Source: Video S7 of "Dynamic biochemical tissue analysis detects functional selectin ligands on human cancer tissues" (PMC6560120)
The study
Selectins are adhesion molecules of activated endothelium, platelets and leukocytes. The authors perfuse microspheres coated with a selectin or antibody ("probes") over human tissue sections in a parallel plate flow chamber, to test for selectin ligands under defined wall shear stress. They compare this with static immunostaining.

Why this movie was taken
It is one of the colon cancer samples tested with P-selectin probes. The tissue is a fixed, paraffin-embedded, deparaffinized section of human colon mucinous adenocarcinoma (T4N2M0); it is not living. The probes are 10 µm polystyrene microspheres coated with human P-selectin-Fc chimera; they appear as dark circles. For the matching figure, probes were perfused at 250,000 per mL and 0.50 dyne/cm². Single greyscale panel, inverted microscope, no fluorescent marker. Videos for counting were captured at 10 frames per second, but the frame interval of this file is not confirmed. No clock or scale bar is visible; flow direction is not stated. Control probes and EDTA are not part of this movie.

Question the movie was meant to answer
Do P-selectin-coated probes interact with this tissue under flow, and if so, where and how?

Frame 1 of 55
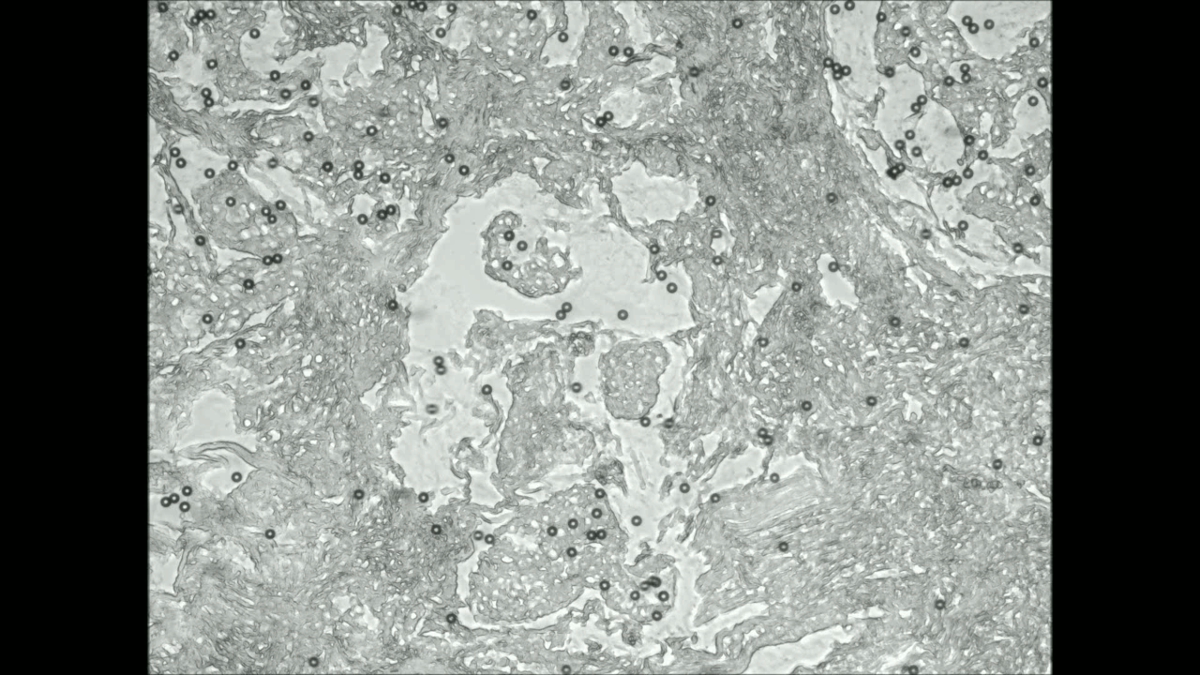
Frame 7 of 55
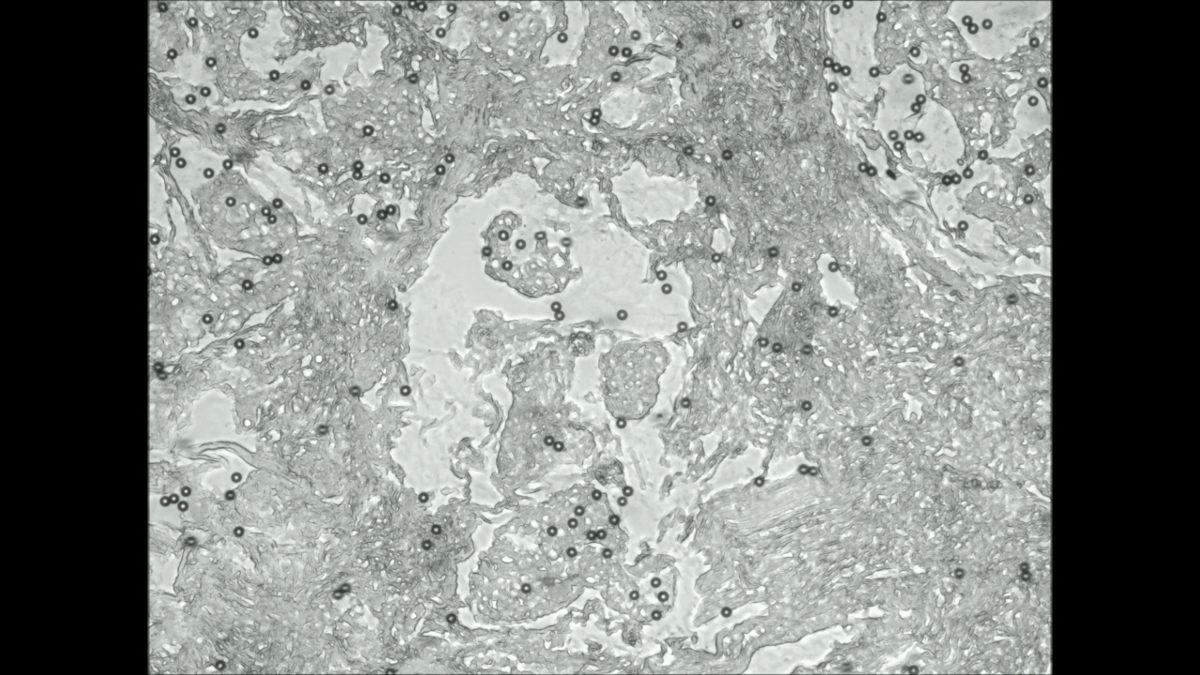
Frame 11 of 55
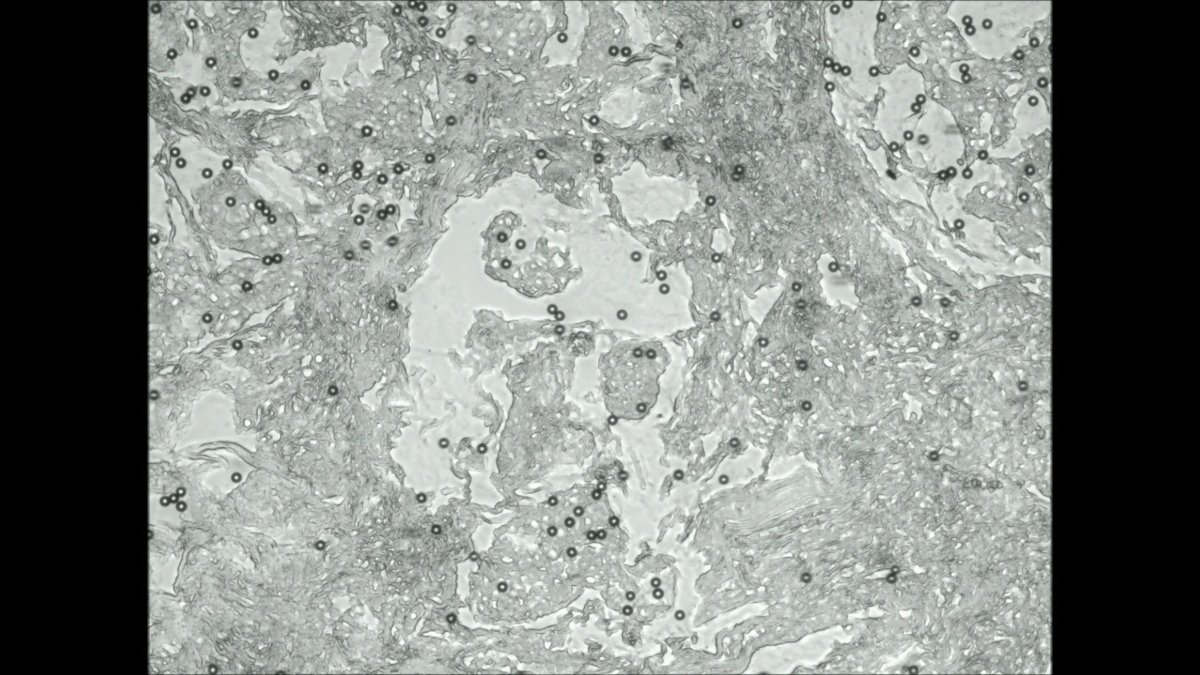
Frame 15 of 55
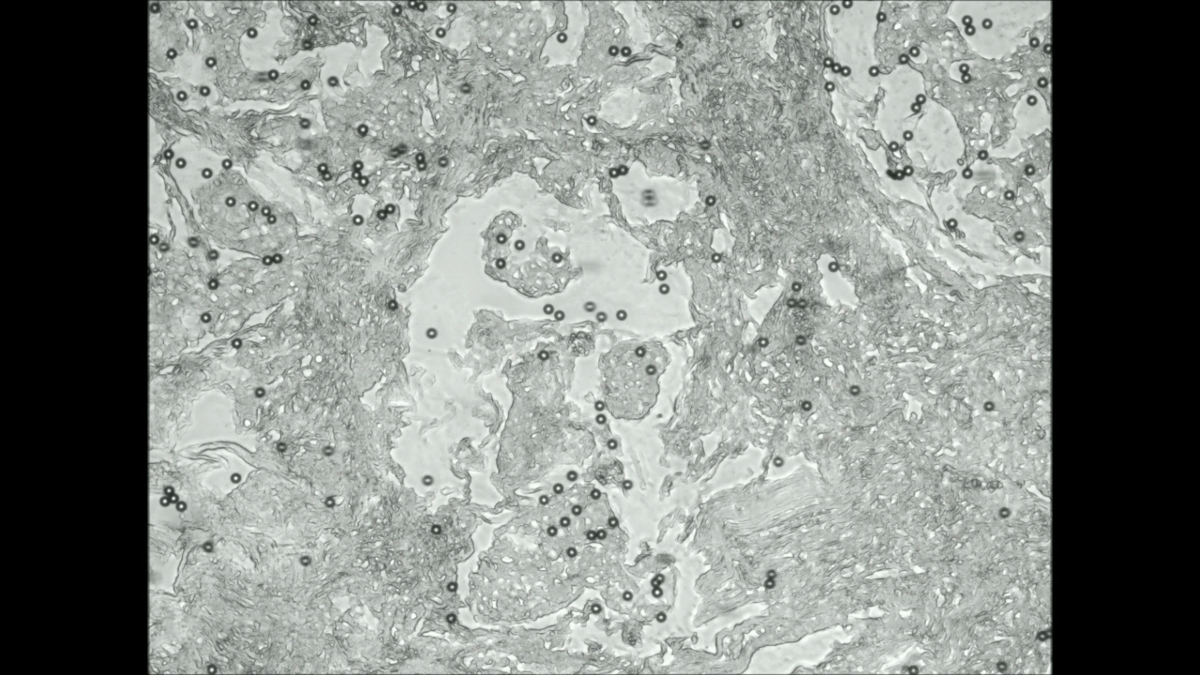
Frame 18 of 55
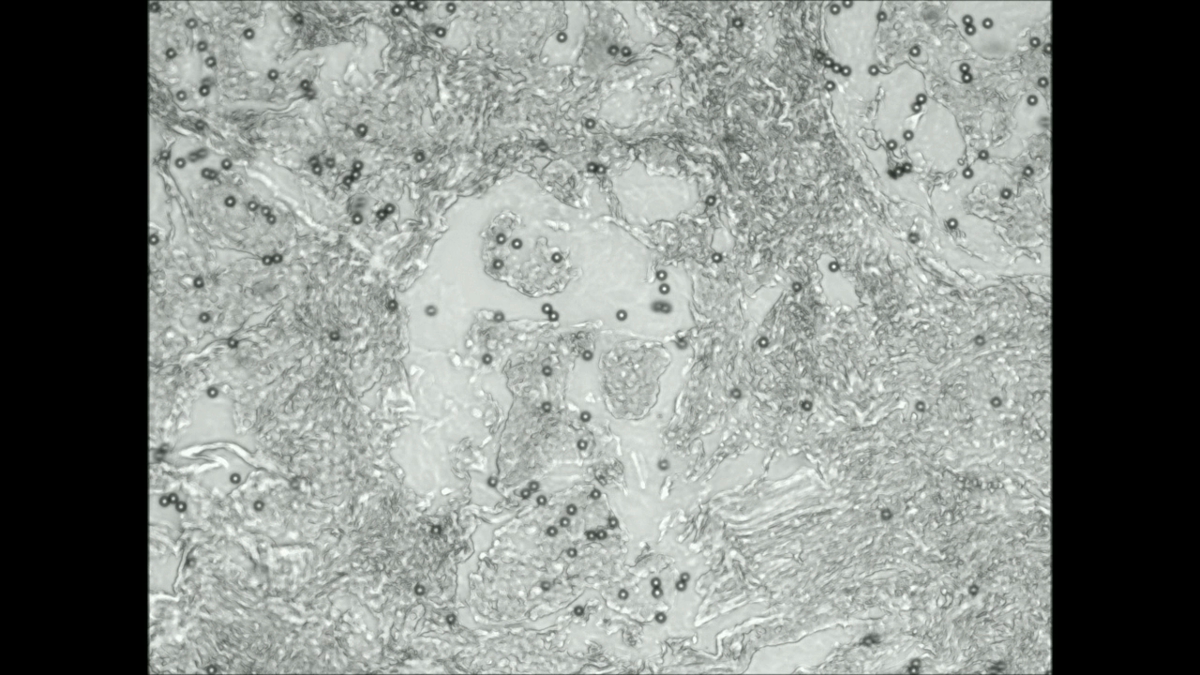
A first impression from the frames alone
Two island residents creep together, hold as a pair, then leave together. Seen: the two residents start over a diameter apart. The first slips about half a diameter early and then holds. The second creeps slowly, faster after about frame 28, and reaches the first by about frame 36. They stay in contact for about nine frames, move together to the island's downstream edge by frame 47, and by frames 50-51 tumble off as a pair. The other starting resident also crept about two diameters over 30 frames before leaving. Inference: many island 'arrests' are very slow rolling or stepwise slip, and a touching neighbour may pass its drag to the first probe or share a failing patch. Known: force on a bond cluster is redistributed when another load joins it. The notes counted residents but did not follow this pairing and joint loss.

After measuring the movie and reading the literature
Two slow beads touch, then leave together
On a cancer tissue slice under flow, two slowly slipping selectin-coated beads touched, held still and then left as a pair, but across three movies beads that came into contact while already held seldom left together.

The pairing is real, for one pair in one movie, but one link in the story is weaker than it looked. Probe A slips once and holds. Probe B, 16.6 px upstream, creeps in steps. By about frame 33 a probe touches A; both hold still in frames 36-42, restart, and leave the island together at 47-48. In frame 29, however, a fast newcomer overlaps B, and an exchange of the two cannot be excluded. So a pair leaves, but that both were starting residents is likely rather than proven. A third probe crept about two diameters and left alone. Drift does not explain these steps.

That apparent arrests include very slow rolling is supported here and is ordinary: the source plots pause-and-slip for one probe in Fig. 3 and pools rolling with firm adhesion. Figs 2 and 4, which use this movie, show no trajectories.

The idea that a neighbour passes on its drag is not shown, and the direct checks go against it. The same residents slip less, not more, while touching: lower in 234 and higher in 132 of 395 residents over S7, S4 and S1. Pairs that came into contact while held left jointly in 16 of 226 cases, compared with 24 of 209 near pairs that did not touch. Pairs that arrived together left together in 26 of 109. The excess of joint exits seen earlier therefore comes largely from travelling doublets.

A weaker neighbour effect remains. Touching residents leave at 1.53 (1.08-2.17) times the solitary rate in S4 and 1.31 (1.11-1.53) in S1; S7 gives 2.07, but its interval, 0.95-4.03, includes no effect. Crowded-site detection loss or shared weak sites could produce this. The antibody control had no touching frames, and EDTA was not scored, so neither tests it.

Passing probes may matter too. In S1 the slip fraction rises to 0.21 in the interval of 2,115 same-row passes, from about 0.13 just before and after. S4 and S7 point the same way but are noisy, and exits barely change. For this pair, the pass at 42-43 was off-row and the farther probe moved more, so I no longer call it a cause.

My reading is ordinary selectin rolling with a chance pairing and a shared exit. The nearest other paper opened, PMC5345883, reports slow rolling by the same method without pairs in the passages read. What would decide the cause is a probe dilution series at constant shear, scoring only contacts acquired while held.

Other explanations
1. Shared weak site or edge, with no mechanical coupling. For: both crossed the same edge; C left alone at the island edge; acquired-contact pairs leave jointly no more than near non-touching pairs (16/226 v 24/209). Against: the pair stayed touching after release. Not separately tested. About 0.2.
2. A passing probe displaced them. For: overlap in frame 29; in S1, slips >1 px in 0.210 of 2,115 same-row passes v 0.126-0.142 at lags of one to five frames. Against for this pair: the frame 42-43 passer ran at y=231, 8 px from A and 17 px from B, yet B moved 1.2 px and A 0.3 px; exit hardly changes (S1 0.019 on-row, 0.009-0.023 at offsets). S4 (190 passes, 0.232) has 0.205 at lag +5; S7 has 60 passes (0.233), with 0.275 at one 16 px offset against 0.25 on-row, and its first test was null (0.176 v 0.149 off-row). About 0.1.
3. Newcomer exchanged with B in frame 29: not excluded, roughly 0.3; this changes identity, not the later pairing.
4. Beads stuck to each other: fits the joint transit; it is one possible means of coupling.
5. Drift or focus: excluded for frames 26-55.

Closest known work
PMC6560120 (source, opened in part): same assay, single-probe pause-and-slip; no pairs found. PMC5345883 (opened in passages) is the nearest other paper opened: L-selectin microspheres rolling on colon cancer sections, tracks clustering where rolling is slow; no bead-bead contact in those passages. PMC4928115 (abstract): loss of one tether gives a neutrophil a microjump. PMC2787012 (abstract): simulation of one selectin-coated sphere in shear. Hydrodynamic interaction of neighbouring rolling cells is recalled from memory only; searches did not return it. Left as new: counts of neighbour and passing-probe effects in this tissue assay.

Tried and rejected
Rejected: that acquired contact makes probes leave as a unit (16/226 pairs, not above 24/209 near non-touching pairs); that touching adds slip; that the frame 42-43 and 5-7 passers struck the pair (offset rows; the nearer probe did not move more); that B's identity is continuous through frame 29. My earlier draft counted each pair possibly twice and called the joint excess contact-specific; in S1 it is as high at 11.5-15 px (40/206) as below 11.5 px (52/290), while S7 gave 0/4 at 11.5-15 px. First detector threshold marked tissue texture. A check gave no output and was repeated as 37. EDTA detection did not finish.

